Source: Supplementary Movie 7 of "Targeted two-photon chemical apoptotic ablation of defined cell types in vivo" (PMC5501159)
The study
The authors label nuclei in living animals (mouse brain, zebrafish) with the DNA-binding dye Hoechst 33342 (H33342), briefly scan one chosen nucleus with a focused two-photon laser to photobleach the dye, a treatment they call 2Phatal, and follow what happens to the cell and its surroundings.

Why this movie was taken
It tests the method in zebrafish, on a hair cell of a lateral line neuromast (a mechanosensory cell cluster). The fish is live, anaesthetised and embedded in agarose, 2-4 days post fertilization. Cyan is H33342 (nuclei); red is Prox1-RFP, a transgenic reporter labelling hair cells. Opening stills show the neuromast before and immediately after 2Phatal, with a yellow arrow on the targeted cell. The time-lapse then has three panels: H33342 (left), Prox1-RFP (middle), merge (right). The methods give confocal imaging every 10-15 min for 4-8 h; the clock printed in the last frame reads 435 min. Scale bar 5 µm.

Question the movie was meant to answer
What happens over the following hours to the targeted hair cell and its nucleus, and to the neighbouring cells?

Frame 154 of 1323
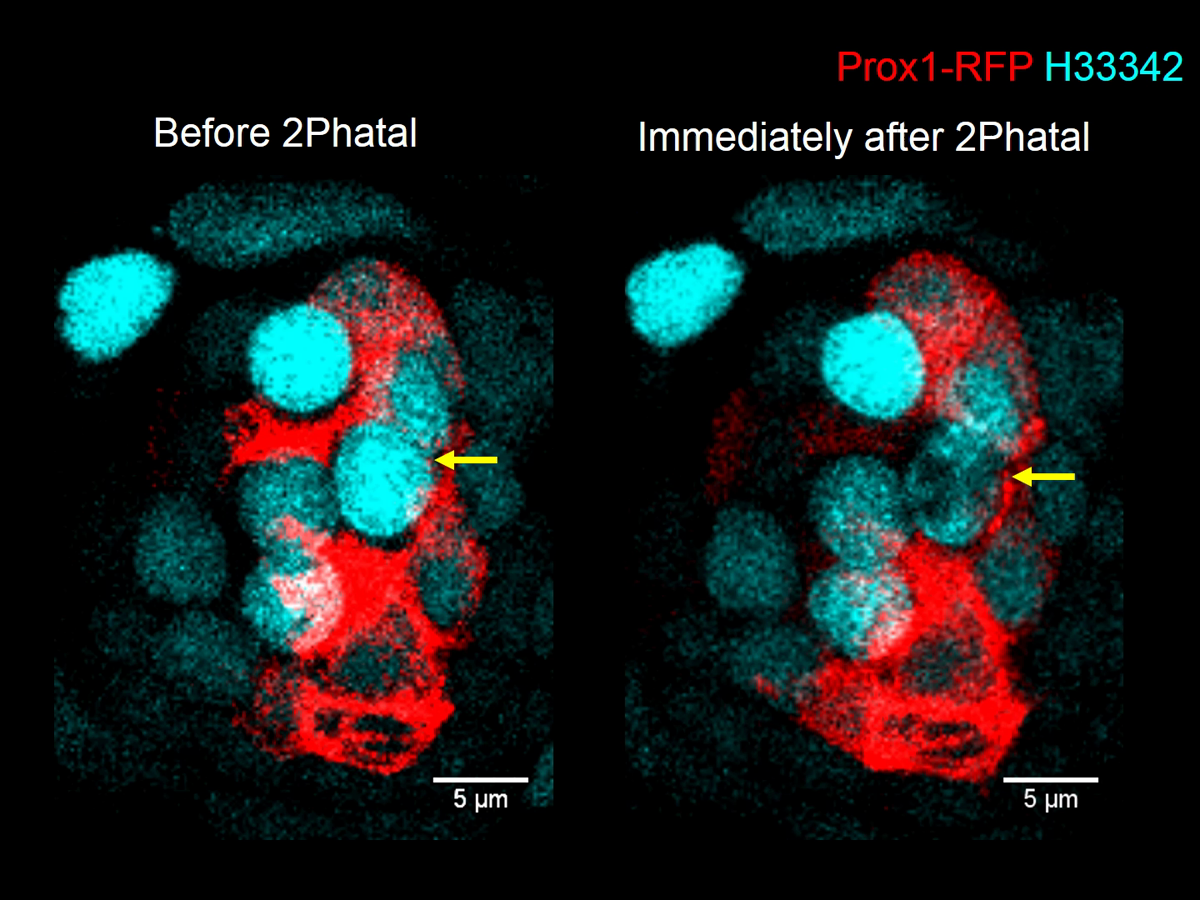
The neuromast is a small water-motion sensor in the fish's skin. Its hair cells, marked here by Prox1-RFP, normally transduce deflection of their apical hair bundles into calcium entry and glutamate release onto lateral line afferents. Support cells surround and separate them, and in other work these cells divide to replace lost hair cells. Nuclei around the cluster that lack RFP-filled cytoplasm are probably support cells, and the flattened nucleus at its edge a mantle or skin cell. In other work, Prox1 protein is found in hair cells and some supporting cells but not in mantle cells [PMC2794270], so the reporter may not be perfectly exclusive to hair cells.

H33342 sits in the minor groove of DNA, so exciting it intensely in one nucleus probably creates reactive oxygen species and DNA damage there while largely sparing the rest of the tissue. The experiment asks whether that lesion kills one hair cell, how its nucleus changes, and whether its neighbours survive.

The lesion has just been delivered. The targeted nucleus has lost much of its H33342 signal, most clearly in its interior, yet keeps its rounded outline and roughly its size. This is loss of dye fluorescence, not yet evidence of chromatin breakdown or death. Adjacent nuclei keep their shape and most of their signal, so the hit is local. Prox1-RFP has also dimmed in a strip of cytoplasm beside the target, perhaps through bleaching or a slight focal shift, while RFP still borders the nucleus on its other side, with no sign of rupture.

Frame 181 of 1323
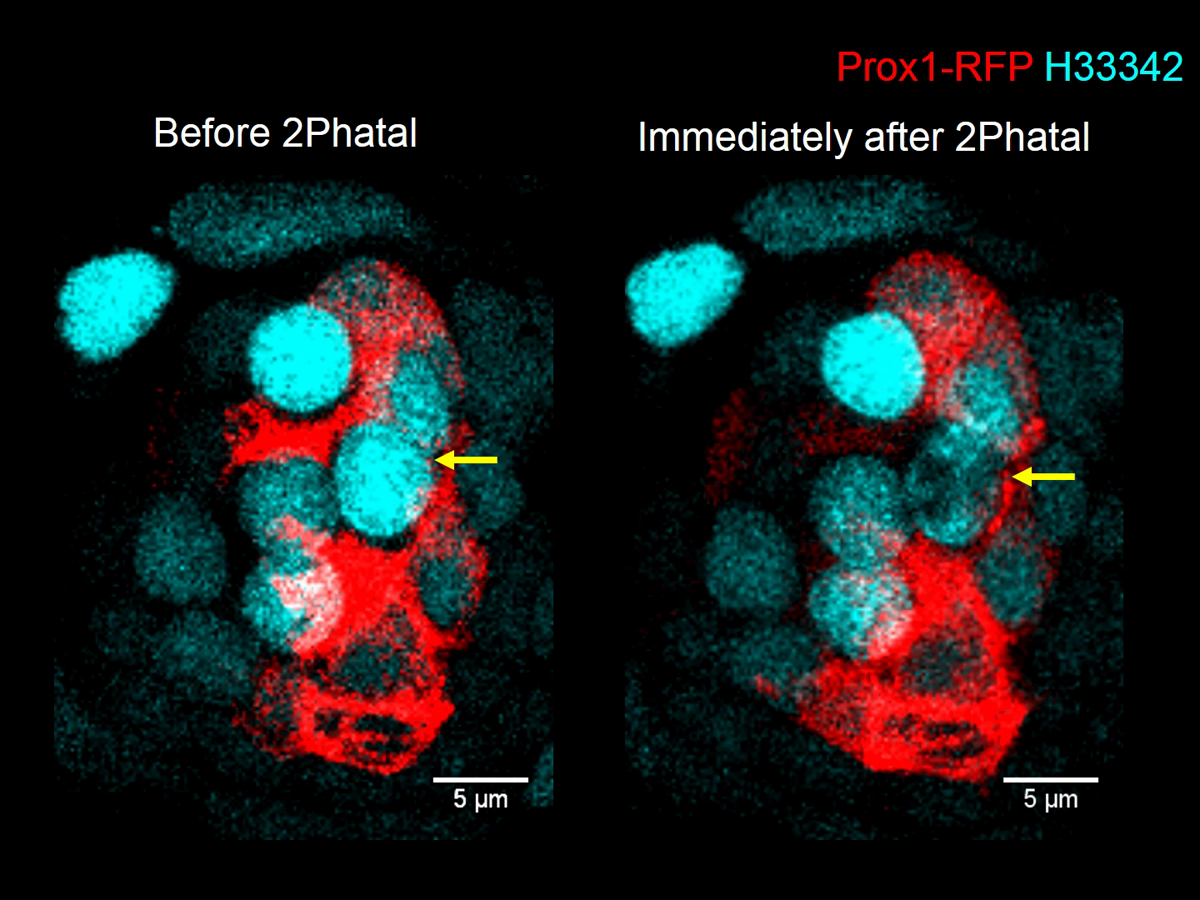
The neuromast shows no new biology here: the same before and after stills are still being held, so no time has passed for the cells and nothing about the hair cell's fate can be read yet.

The held view does show that the lesion is uneven within the targeted nucleus. H33342 remains in patches toward two opposite ends, while the middle and one side are dark. Interphase chromatin mixes little over short times and bound dye exchanges slowly, so this pattern probably records where the laser dwelt rather than any rearrangement of the DNA. In apoptosis, chromatin would be expected to condense into a smaller, brighter body, and here the nucleus is dimmer and not shrunken. Any damage response, such as DNA-break signalling leading to caspase activation, would be invisible to these two labels at this stage.

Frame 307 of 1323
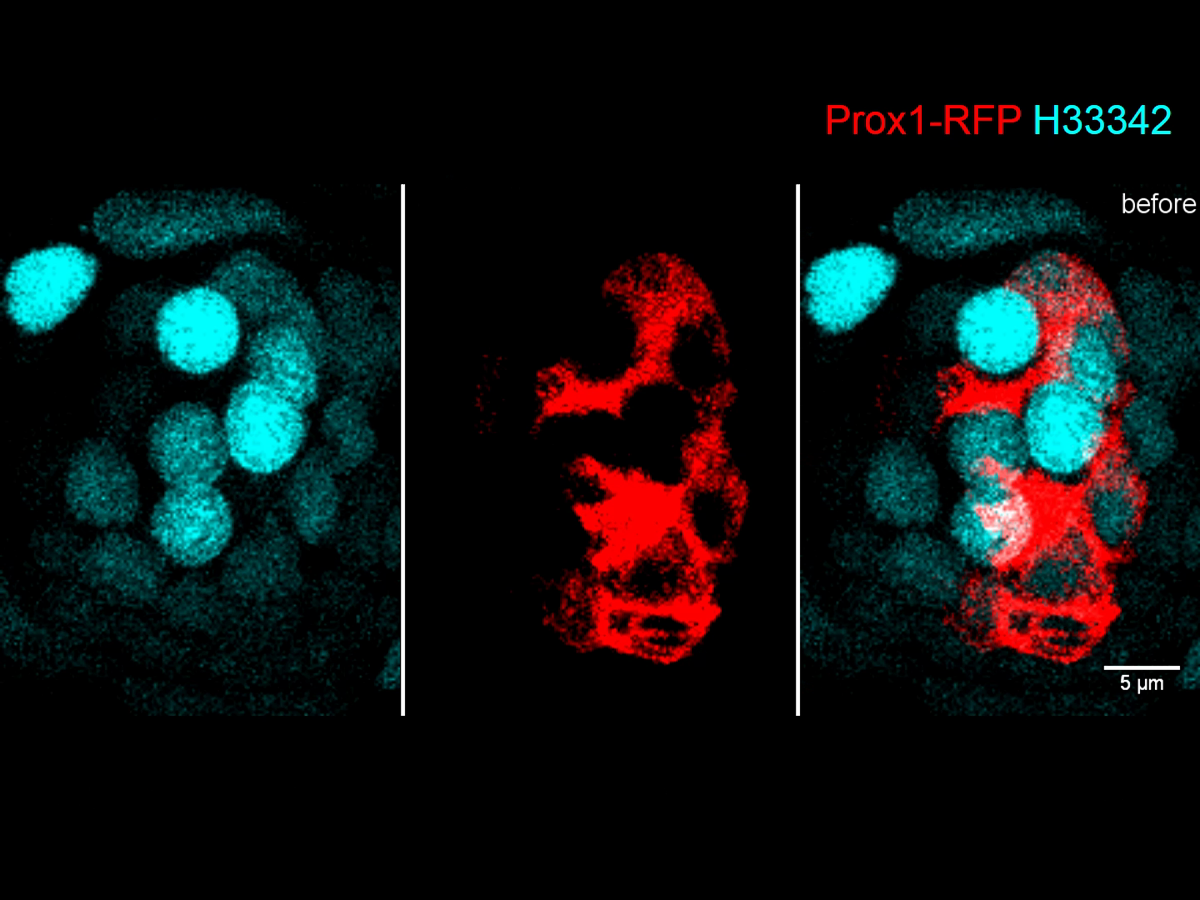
The neuromast is back at its pre-lesion baseline because the time-lapse opens with a "before" image. The targeted nucleus's full, even H33342 signal is therefore not dye recovery or DNA repair. At this point it is smooth, oval, about 5.1 by 5.8 µm and among the most strongly stained in the cluster, with no sign of fragmentation or collapse, so later changes can be measured against an intact nucleus. Other nuclei stain very unevenly, probably reflecting dye access, depth or chromatin state.

Prox1-RFP, seen alone, fills cytoplasm and leaves nucleus-shaped gaps, so a hair cell is recognised by RFP-filled cytoplasm around its nucleus, not by RFP in the nucleus. The targeted nucleus has RFP along its outer flank and below but none on its inner side, so some of that label could belong to touching hair cells. Loss of RFP there will need cautious reading, making the nucleus the clearer readout of this cell's fate.

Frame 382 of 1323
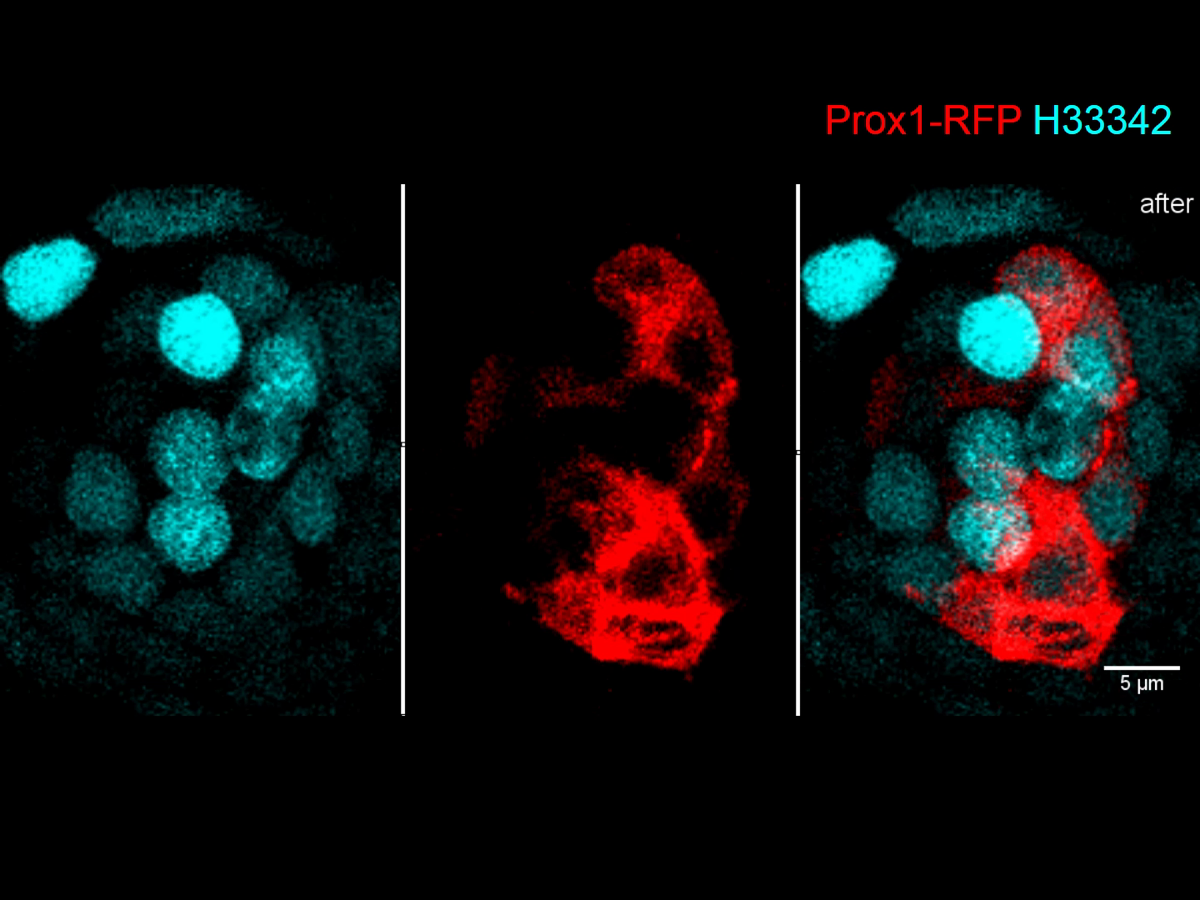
The targeted hair cell now carries the lesion, but it has not visibly begun to die. Its nucleus has gone from one of the most strongly stained in the cluster to a dim, mottled oval with a dark interior, at nearly unchanged size. The brighter patch at its upper end abuts the next nucleus, so some of that signal may be the neighbour's. Prox1-RFP still leaves a gap where the nucleus sits, which gives no hint of envelope rupture, although the RFP around it may not all be this cell's.

RFP has faded in the arm of cytoplasm between the inner nuclei and narrowed to a thin bright line along the target's outer flank. At the same time it has appeared or strengthened at the cluster's far side and lower edge. Bleaching cannot explain those gains, so a small shift in tissue or focus is likelier for much of the change than I first allowed. Neighbouring nuclei remain rounded and stained, so any death programme is still upstream of visible chromatin condensation.

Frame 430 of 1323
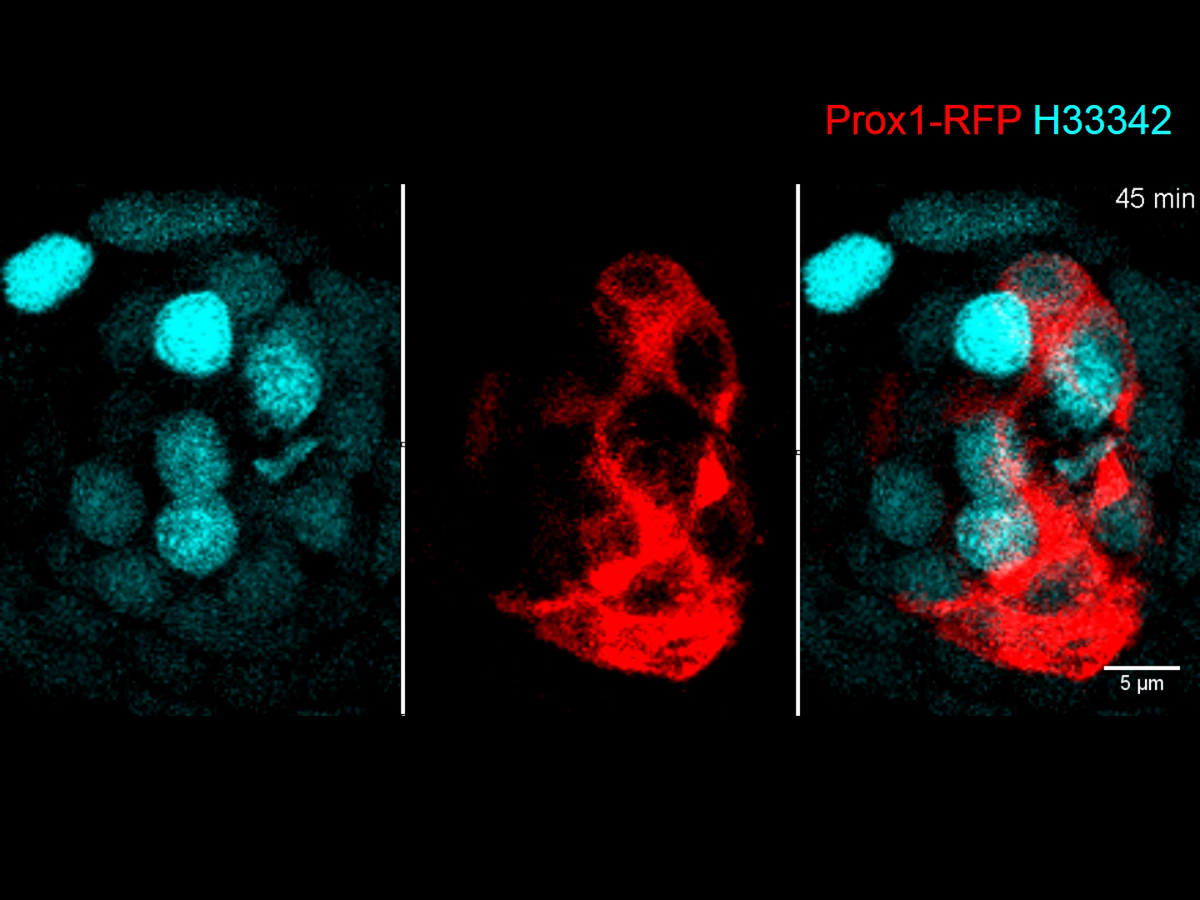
The targeted hair cell has entered nuclear collapse within 45 min of the lesion. Its nucleus changes little by 15 min, then by 30 min swells into a rounder, dimmer body with most H33342 at its rim, while the inner neighbouring nucleus narrows as if pressed. The swelling is modest: about 4.7 by 5.3 µm just after the lesion becomes 5.6 by 6.0 µm, only slightly above the pre-lesion size, so a small change of optical plane could account for part of it. By 45 min only a thin, crooked sliver of H33342 remains beside a dark space. Swelling suggests lost control of ions and water or loosened chromatin; the sliver is probably condensed chromatin, its brightness limited by the earlier bleaching. Shrinkage fits apoptosis, but swelling first leaves a more necrosis-like death possible; in other work, V-ATPase-deficient hair cells swell and burst without caspases [PMC8319552].

A compact, intense wedge of Prox1-RFP now lies against the sliver and next to a dim nucleus on the outer flank. It may be the dying cell's shrunken cytoplasm with its RFP concentrated, or a neighbour's cytoplasm, because RFP rises in the lower cluster in the same 15 min step, which points to a change of plane. The dark space could be a swollen vacuole or fluid left by shrinkage.

The nucleus above survives intact, confirming that much of the "upper patch" belonged to it. Other neighbours also keep whole nuclei, so visible damage remains confined to one cell.

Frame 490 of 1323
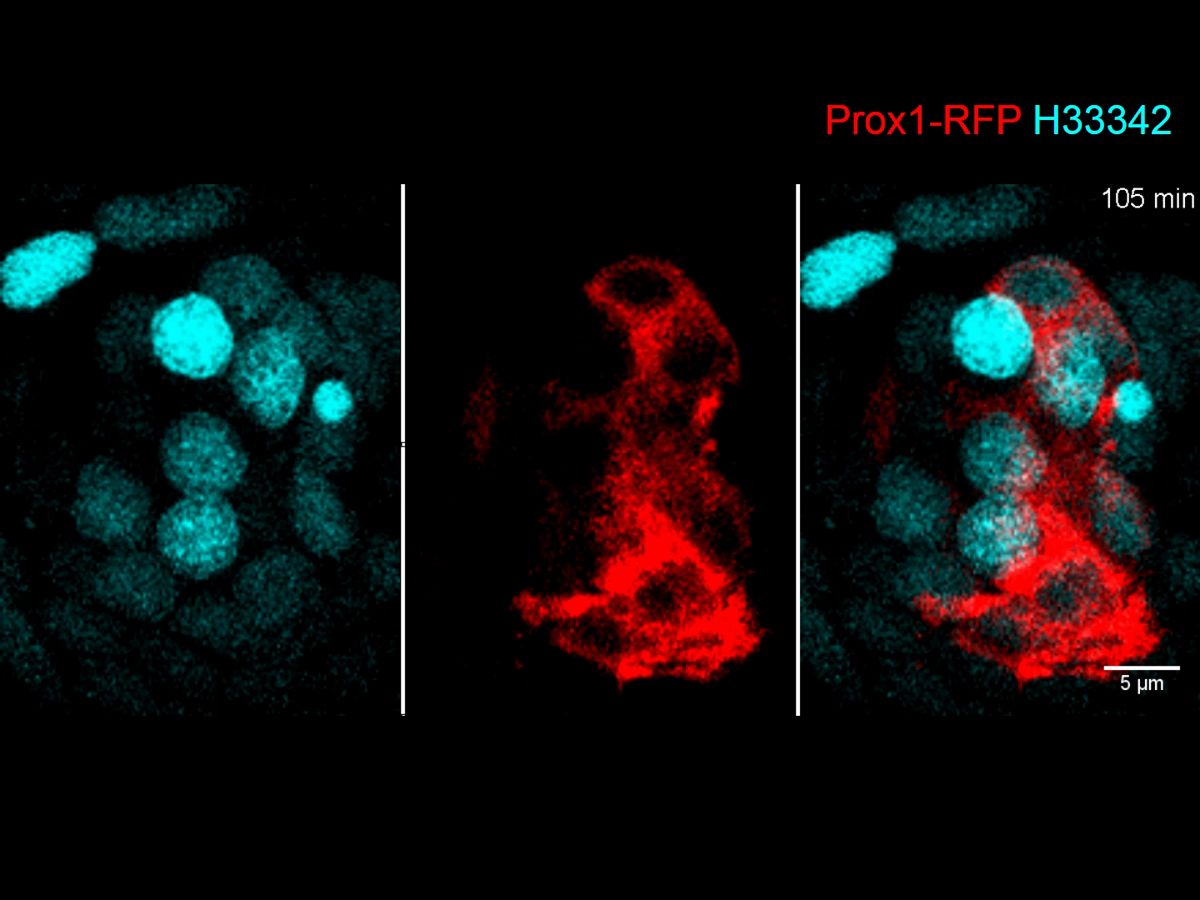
The targeted hair cell's nucleus has become pyknotic, and its remains are being moved out of the hair-cell cluster. The sliver of chromatin thickens into a lumpy curl by 60 min, rounds into a small ball against the nucleus above by 75 min, then brightens and shifts to the outer flank by 90 min as a body about 2.6 µm across, ending just beyond the RFP border. Compaction concentrates the remaining dye, so brightness can rise without new staining. This strengthens the case for apoptosis, although pyknosis can also follow necrosis [PMC8319552] and no caspase marker is present.

The ball's displacement suggests extrusion or uptake by a neighbour. It comes to lie on the upper edge of a dim nucleus outside the RFP border, probably a support or mantle cell, which makes that cell a candidate; no engulfing membrane is labelled. The RFP wedge stays behind beside the lower flank nucleus and drops out of view between 90 and 105 min. RFP weakens across the rest of the cluster in that same step, so a change of plane could hide the wedge, and its loss need not mean cytoplasm was cleared.

Weak RFP fills the dark space, mostly by 75 min, and the inner nucleus rounds up again, so surviving cells are probably closing the gap, although RFP spreading within the dying cell could look similar. Their nuclei remain intact.

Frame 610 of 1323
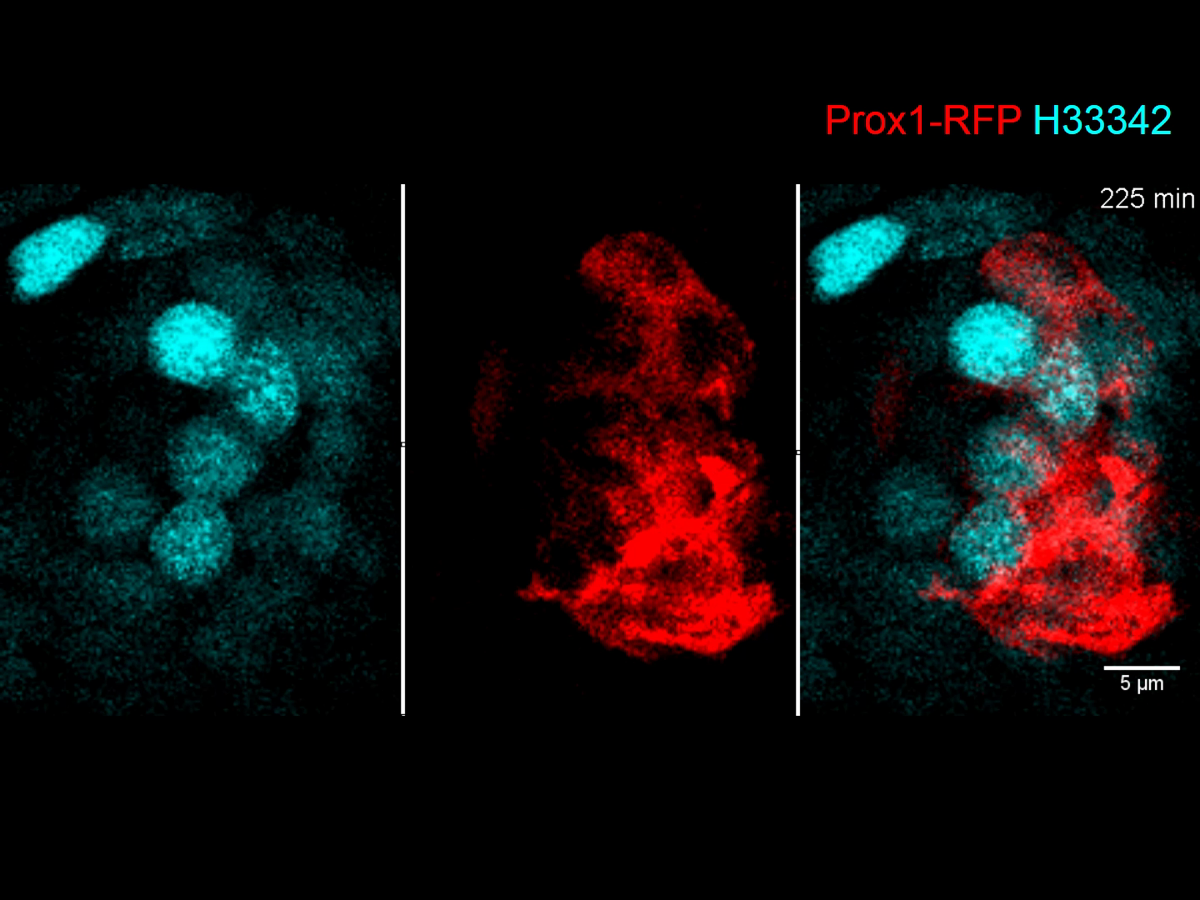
The dead hair cell's condensed nucleus first persists, then leaves view. To 180 min the pyknotic ball stays single, compact at about 2.5 µm and within roughly 2 µm of the same spot on the cluster's outer flank, so it does not fragment as apoptotic nuclei often do. By 195 min it is smaller and much dimmer, and by 210 min it is gone, leaving only the dim nucleus it had been lying against. If a neighbour engulfed it, this could be phagolysosomal acid and DNase breaking down the chromatin and releasing dye. In other work, macrophages take up pyknotic hair-cell nuclei and debris within tens of minutes of ototoxic injury [PMC7820375]. The ball could equally have been carried out of the optical plane. Neighbouring nuclei also dim by 195 min, though less than the ball, so a focal shift may contribute.

A bright patch of Prox1-RFP is back beside the lower flank nucleus by 150 min, within about 0.5 µm of where the wedge stood before 105 min, as RFP strengthens through the cluster. It is therefore probably the same structure returning to the plane, not newly arriving debris, and it lasts to 225 min, becoming angular around a dark centre. It could be the dead cell's retained cytoplasm or, just as well, a living hair cell's.

The nearby nuclei remain whole, with none condensing or visibly dividing, so damage stays confined to one cell and replacement has not visibly begun.

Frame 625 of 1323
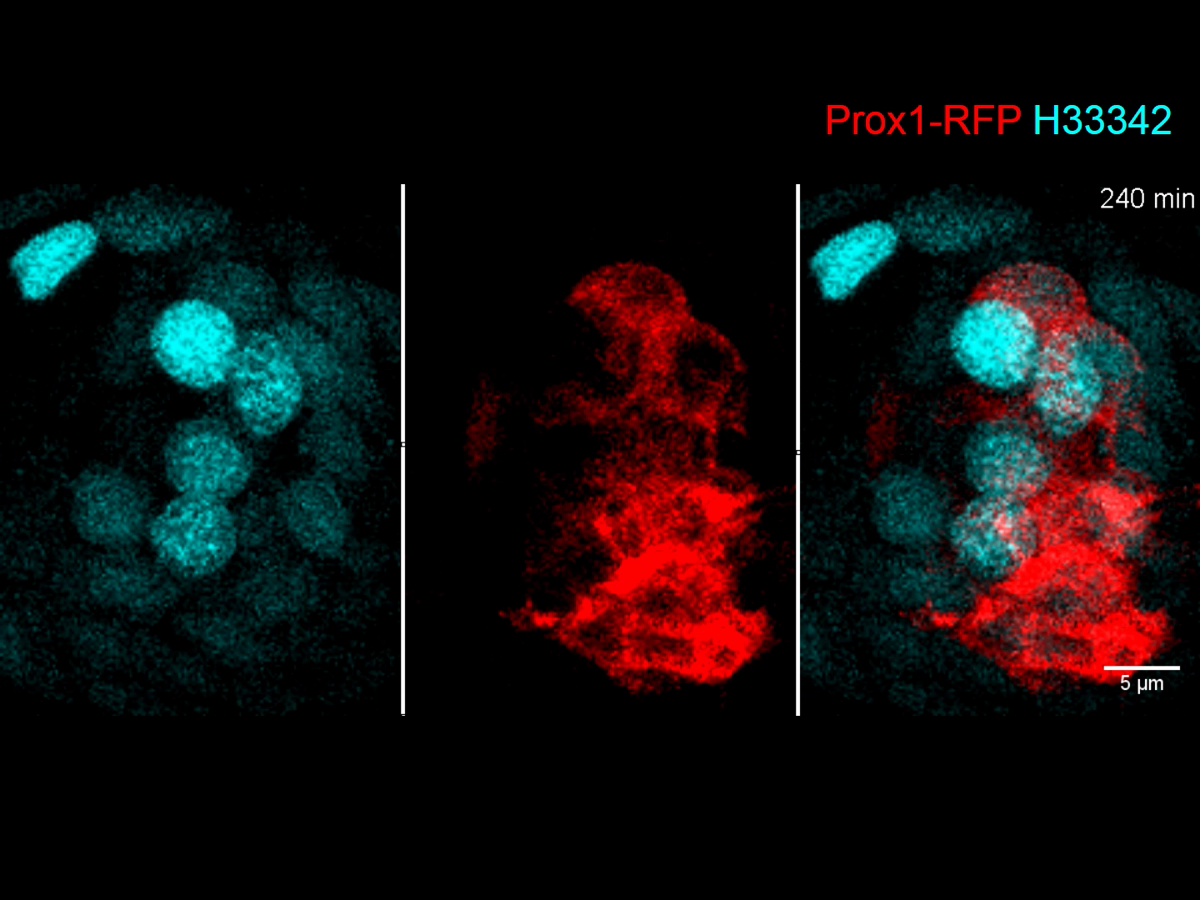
The neuromast shows no new death step over these 15 minutes, and the pyknotic ball does not return. The dim nucleus on the lower flank sharpens, so its blur at 225 min was focal or due to motion and not damage. The upper and inner nuclei are whole and hardly change in brightness, so they are stable but have not regained what they lost since 180 min. The plane may therefore still be slightly off, and the ball's absence here only weakly favours breakdown inside a neighbour or removal over a focal shift.

The two labels can again be compared. At 225 min the RFP image sat nearly 2 µm off the nuclei, probably because the fish moved between channels, and it has now come back into register. The bright Prox1-RFP patch overlaps a whole, dim nucleus on the flank below the ball's former site. That favours the patch being a living hair cell's cytoplasm, although an engulfing cell loaded with RFP debris could look similar. Where the dead cell was, only weak RFP and thin strands span the gap between the upper and lower hair cells, so no replacement hair cell is evident. No neighbouring nucleus is condensing or dividing.

